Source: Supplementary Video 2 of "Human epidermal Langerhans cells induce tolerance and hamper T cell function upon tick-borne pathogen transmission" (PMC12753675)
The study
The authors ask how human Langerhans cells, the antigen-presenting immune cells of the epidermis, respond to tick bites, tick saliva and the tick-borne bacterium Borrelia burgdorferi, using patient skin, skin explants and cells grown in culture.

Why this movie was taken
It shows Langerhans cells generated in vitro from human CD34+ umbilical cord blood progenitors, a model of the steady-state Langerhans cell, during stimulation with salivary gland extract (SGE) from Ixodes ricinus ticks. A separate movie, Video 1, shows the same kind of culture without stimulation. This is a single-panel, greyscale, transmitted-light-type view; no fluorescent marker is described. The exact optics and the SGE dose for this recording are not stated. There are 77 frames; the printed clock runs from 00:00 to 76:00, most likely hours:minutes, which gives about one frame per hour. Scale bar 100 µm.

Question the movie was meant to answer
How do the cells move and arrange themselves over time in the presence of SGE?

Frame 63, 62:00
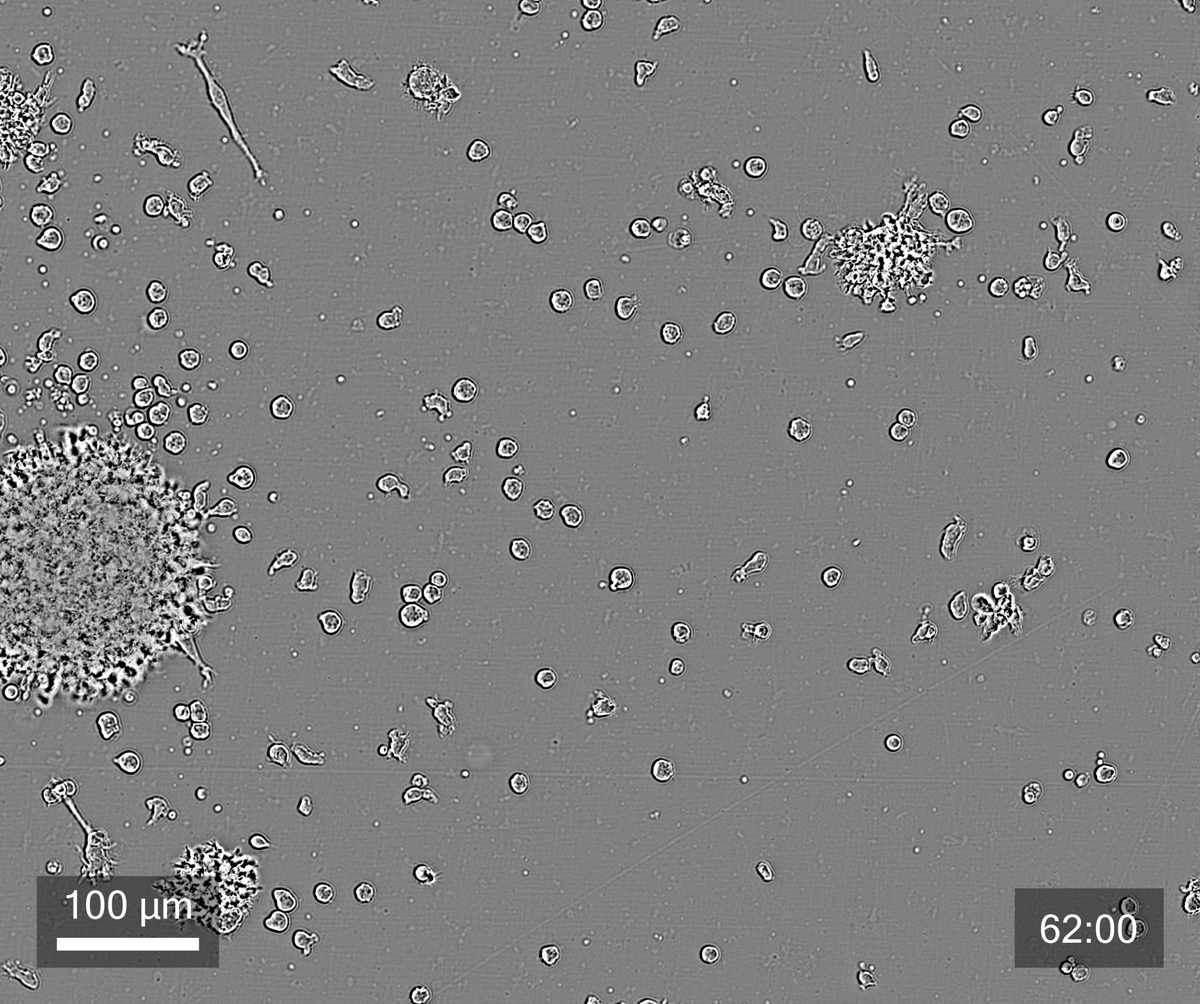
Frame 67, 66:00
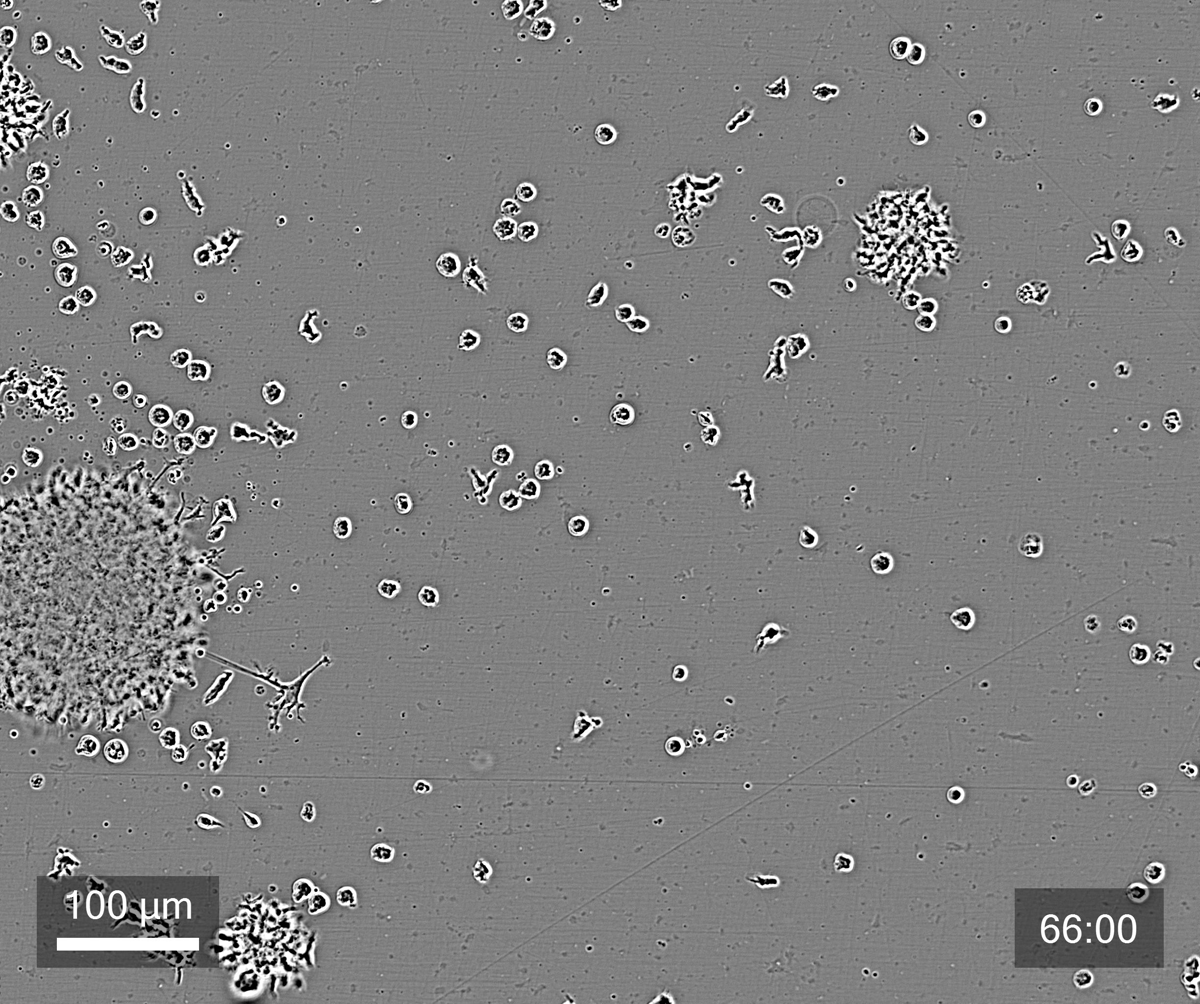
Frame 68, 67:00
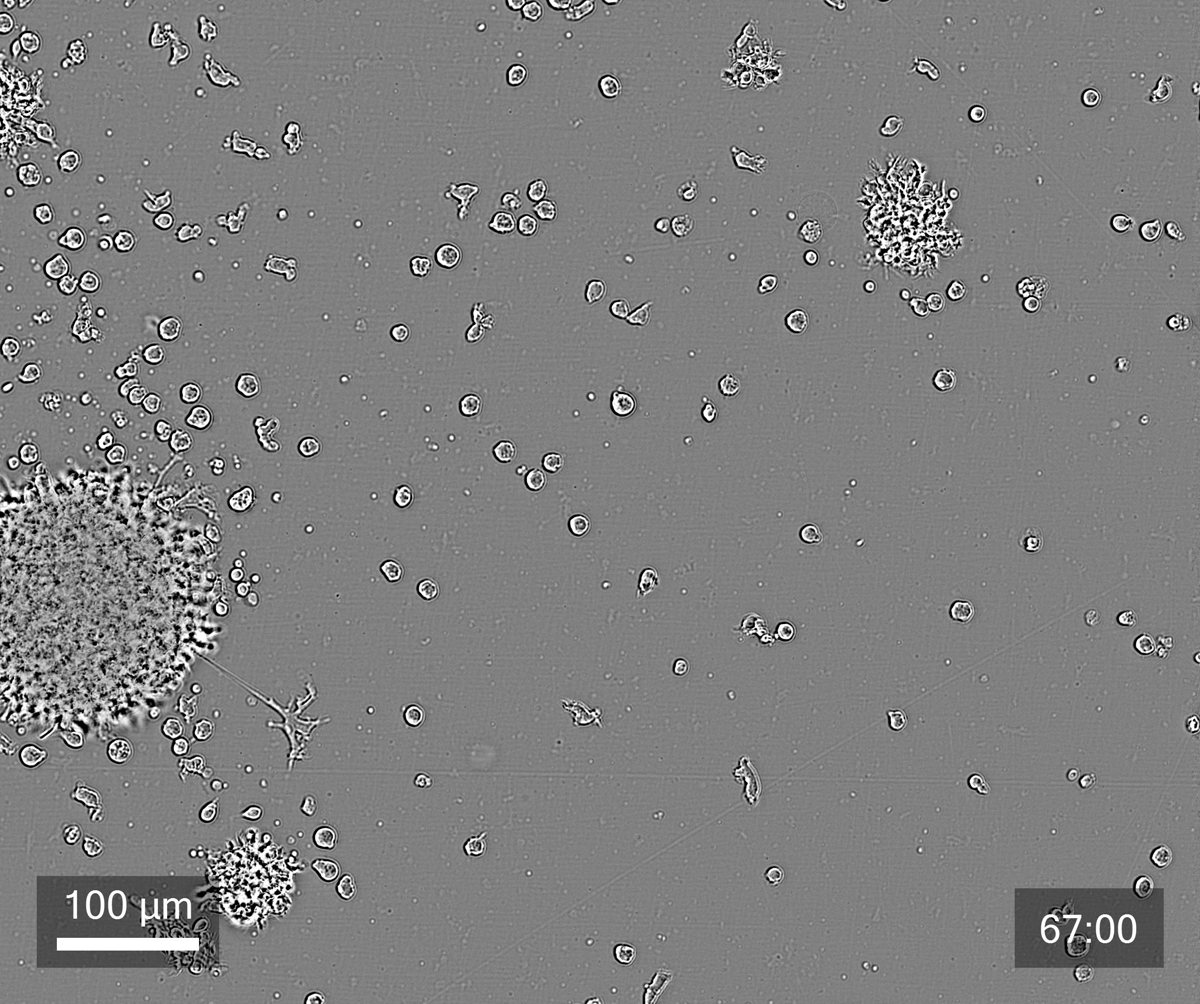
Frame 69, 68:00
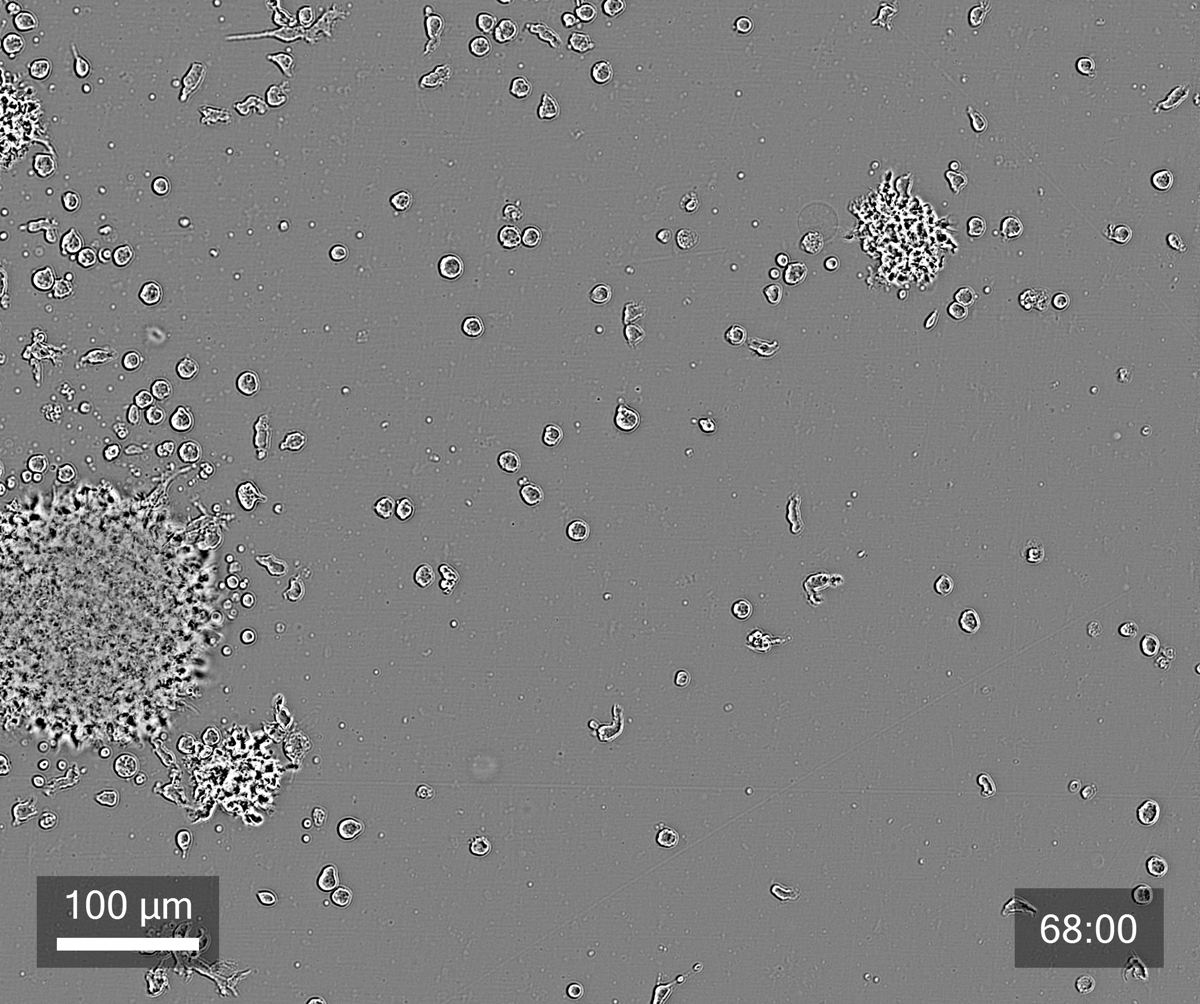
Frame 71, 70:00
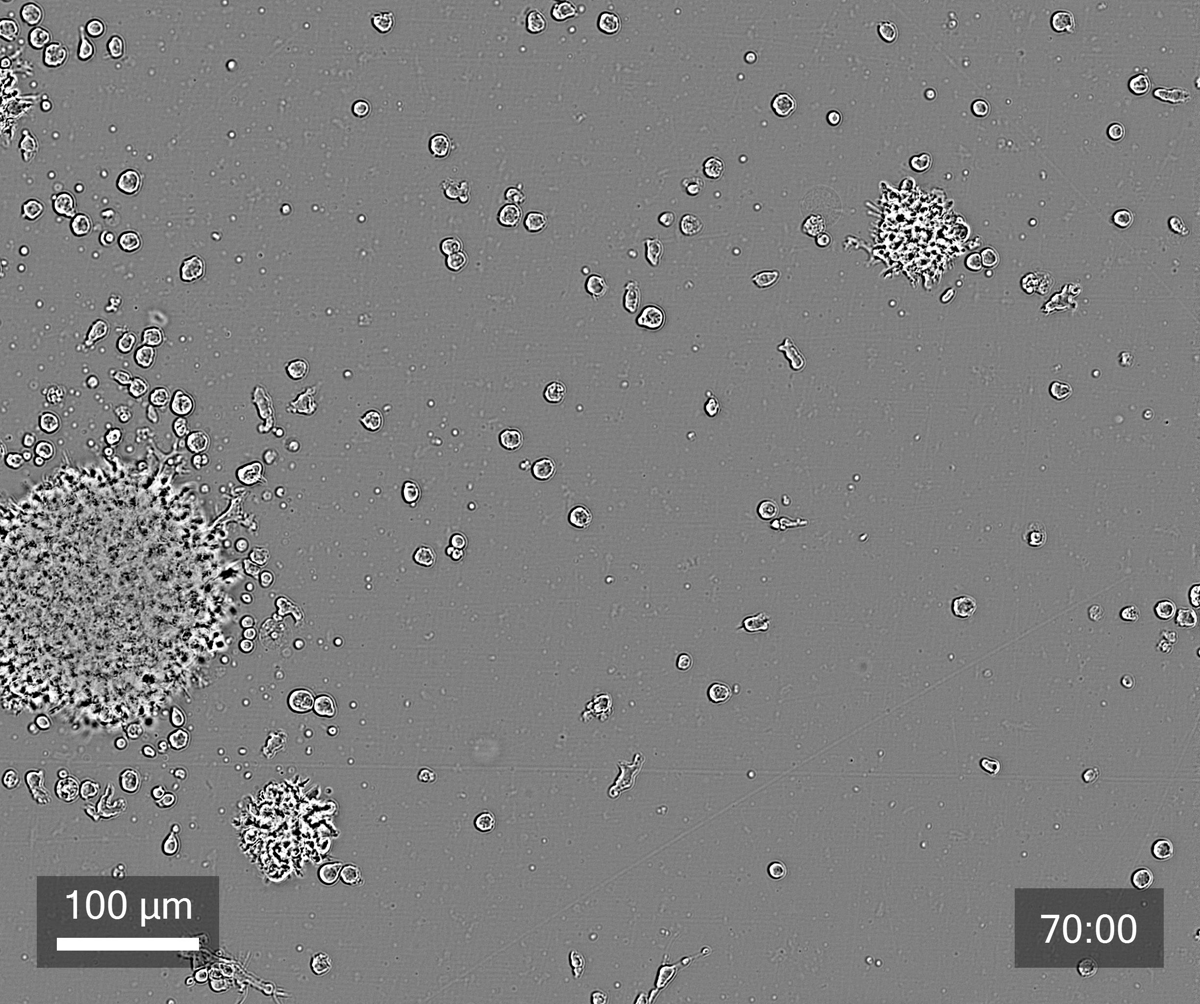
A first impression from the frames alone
Remaining single cells look rounder as the open field empties, suggesting loss of polarity before cells disappear. At 13:00 many single cells are elongated with fronts and tails. At 66:00 and 72:00, which have a similar dark-interior focus, most mid-field singles are round, and numbers fall to about 65-75 by 76:00. Comparing frames of similar focus makes a pure optical effect less likely. Loss of polarity would favour failing health, detachment or a motility-arrest state over brisk emigration as the cause of thinning. Tick saliva is known to impair immune-cell migration in other systems, but an SGE effect here is only a guess. Ageing medium would look the same.

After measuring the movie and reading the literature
Thinning cells get modestly rounder, cause untested
In one three-day recording of human Langerhans-type cells exposed to tick gland extract, the share of stretched-out single cells is lower late (21 of 115) than early (89 of 231), but round cells are lost too, no usable untreated comparison exists, and the last abrupt drop in number may be a physical disturbance of the dish.

What cannot be tested comes first. There is one SGE movie, its control (Video 1) is too crowded, there is no viability dye, and hourly frames do not follow individuals. Cause is therefore open.

What is seen is a modest change of shape. Cord-blood Langerhans cells on open plastic are a mix of round and elongated cells. In focus-matched frames 89 of 231 isolated cells are elongated early (frames 5, 14) and 21 of 115 late (frames 67, 73). Scoring crops with labels hidden gave 28 of 46 polarised early and 18 of 60 late. Freshly settled cells in frame 1 give 8%, so the measure sees round populations. The change survives restriction to larger cells and to isolated cells. Across all frames the share holds at 0.30-0.34 to frame 63, then 0.22-0.23. A sharp onset is doubtful: in matched focus, 52 h (20 of 77) does not differ from 66 h (10 of 63, P=0.21) or 72 h (11 of 52, P=0.67), and solidity never changes. Repeated still cells make all the P values optimistic. By aspect ratio most singles were already round early.

Round cells do not accumulate: elongated cells fall from 43 to 12 per frame, round ones from 82 to 38. Faster loss of polarised cells, capture by growing aggregates and retraction would look alike. Poor health is suggested by more small cells (14% to 29%) and debris-like crops (4 of 48 to 19 of 72), but free debris does not rise. Some round cells sit still for hours, yet 44 of 208 stay put for 3 h late against 72 of 370 at the start, and elongated cells still move. Arrest is not shown.

The final drop deserves caution. Between 74:00 and 75:00 position matches fall from 45% to 13%, the lowest of 76 intervals, then recover; objects go from 71 to 44, and a group of still cells vanishes together. I infer a disturbance, about 70%; no common shift was found, and smaller segmented size may add to the drop.

The paper uses these movies only to claim emigration from large clusters into smaller ones; Fig. 3G gives one still per condition, and the SGE still appears to be another field. The nearest opened paper reports clustering of cord-blood Langerhans cells with Hyalomma SGE, and reduced migration of related dendritic cells. Rounding of activated Langerhans cells is known. What remains new is one uncontrolled measurement, useful mainly as a caution against reading the emptying field as brisk emigration.

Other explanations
(1) Polarised cells preferentially leave or join aggregates, with no cell changing shape (about 30%). For: large-object area rises from 25,800-36,000 px (frames 5-14) to 72,500-78,000 px (frames 67-74) in focus-matched frames. Against: the aggregates are cut by the frame edge and drift in view; no capture was counted. Overlaps with the best account.
(2) SGE-specific loss of polarity or adhesion (about 8%). For: other tick extract work reports clustering and reduced dendritic-cell migration. Against: elongation stays at 0.30-0.34 for about 63 h with SGE present; no density-matched control.
(3) Maturation into rounder, loosely attached migratory cells (about 10%). For: activated Langerhans cells become roundish; the paper reports CCR7 and CXCR4 rise. Against: several late round cells look still.
(4) Focus, segmentation or repeat counting of a few still cells (about 7%). For: solidity unchanged, 52-53 h vs late not significant. Against: focus-matched and hidden-label scoring agree on early vs late.

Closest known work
Nearest, opened by keyword: PMC6070959. Cord-blood CD34+ Langerhans cells and dermal dendritic cells given Hyalomma tick SGE aggregated in clusters; the authors asked whether adhesiveness is lost; SGE lowered transwell migration of monocyte-derived DCs. Same: cell type and kind of extract. Differs: tick genus, and the passages read show no time-lapse or shape measure. What is left as new: only a quantified, uncontrolled late fall in elongated single cells in one Ixodes SGE movie.
PMC9555864 (opened by keyword): activated human Langerhans cells become roundish; RTN1A blockade rounds them and reduces emigration. Epidermal sheets, no tick material in the passages read.
PMC3846740 (opened by keyword): tick saliva raises macrophage and lowers fibroblast migration through PGE2. Different cells.
PMC4304185, PMC6699855 (listing only): tick saliva on dendritic cells; an evasin and chemotaxis. Not opened.

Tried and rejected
Solidity as polarity measure: focus-dependent, no change in focus-matched frames.
Common drift of loose cells over the plastic: displacement peak is at zero in every interval within +/-200 px.
Rising debris as proof of death: no rise.
Video 1 as matched control: too dense. Its image correlation shows no break at frames 75-76 (0.96); packed aggregates dominate, so a plate-wide disturbance is neither shown nor excluded.
Abrupt onset at frame 64: kept only as an all-frames result, because focus-matched 52-53 h versus late tests are not significant.
Not run: count of long-still round cells lost at frame 76 against other intervals; individual tracking; viability (no dye).

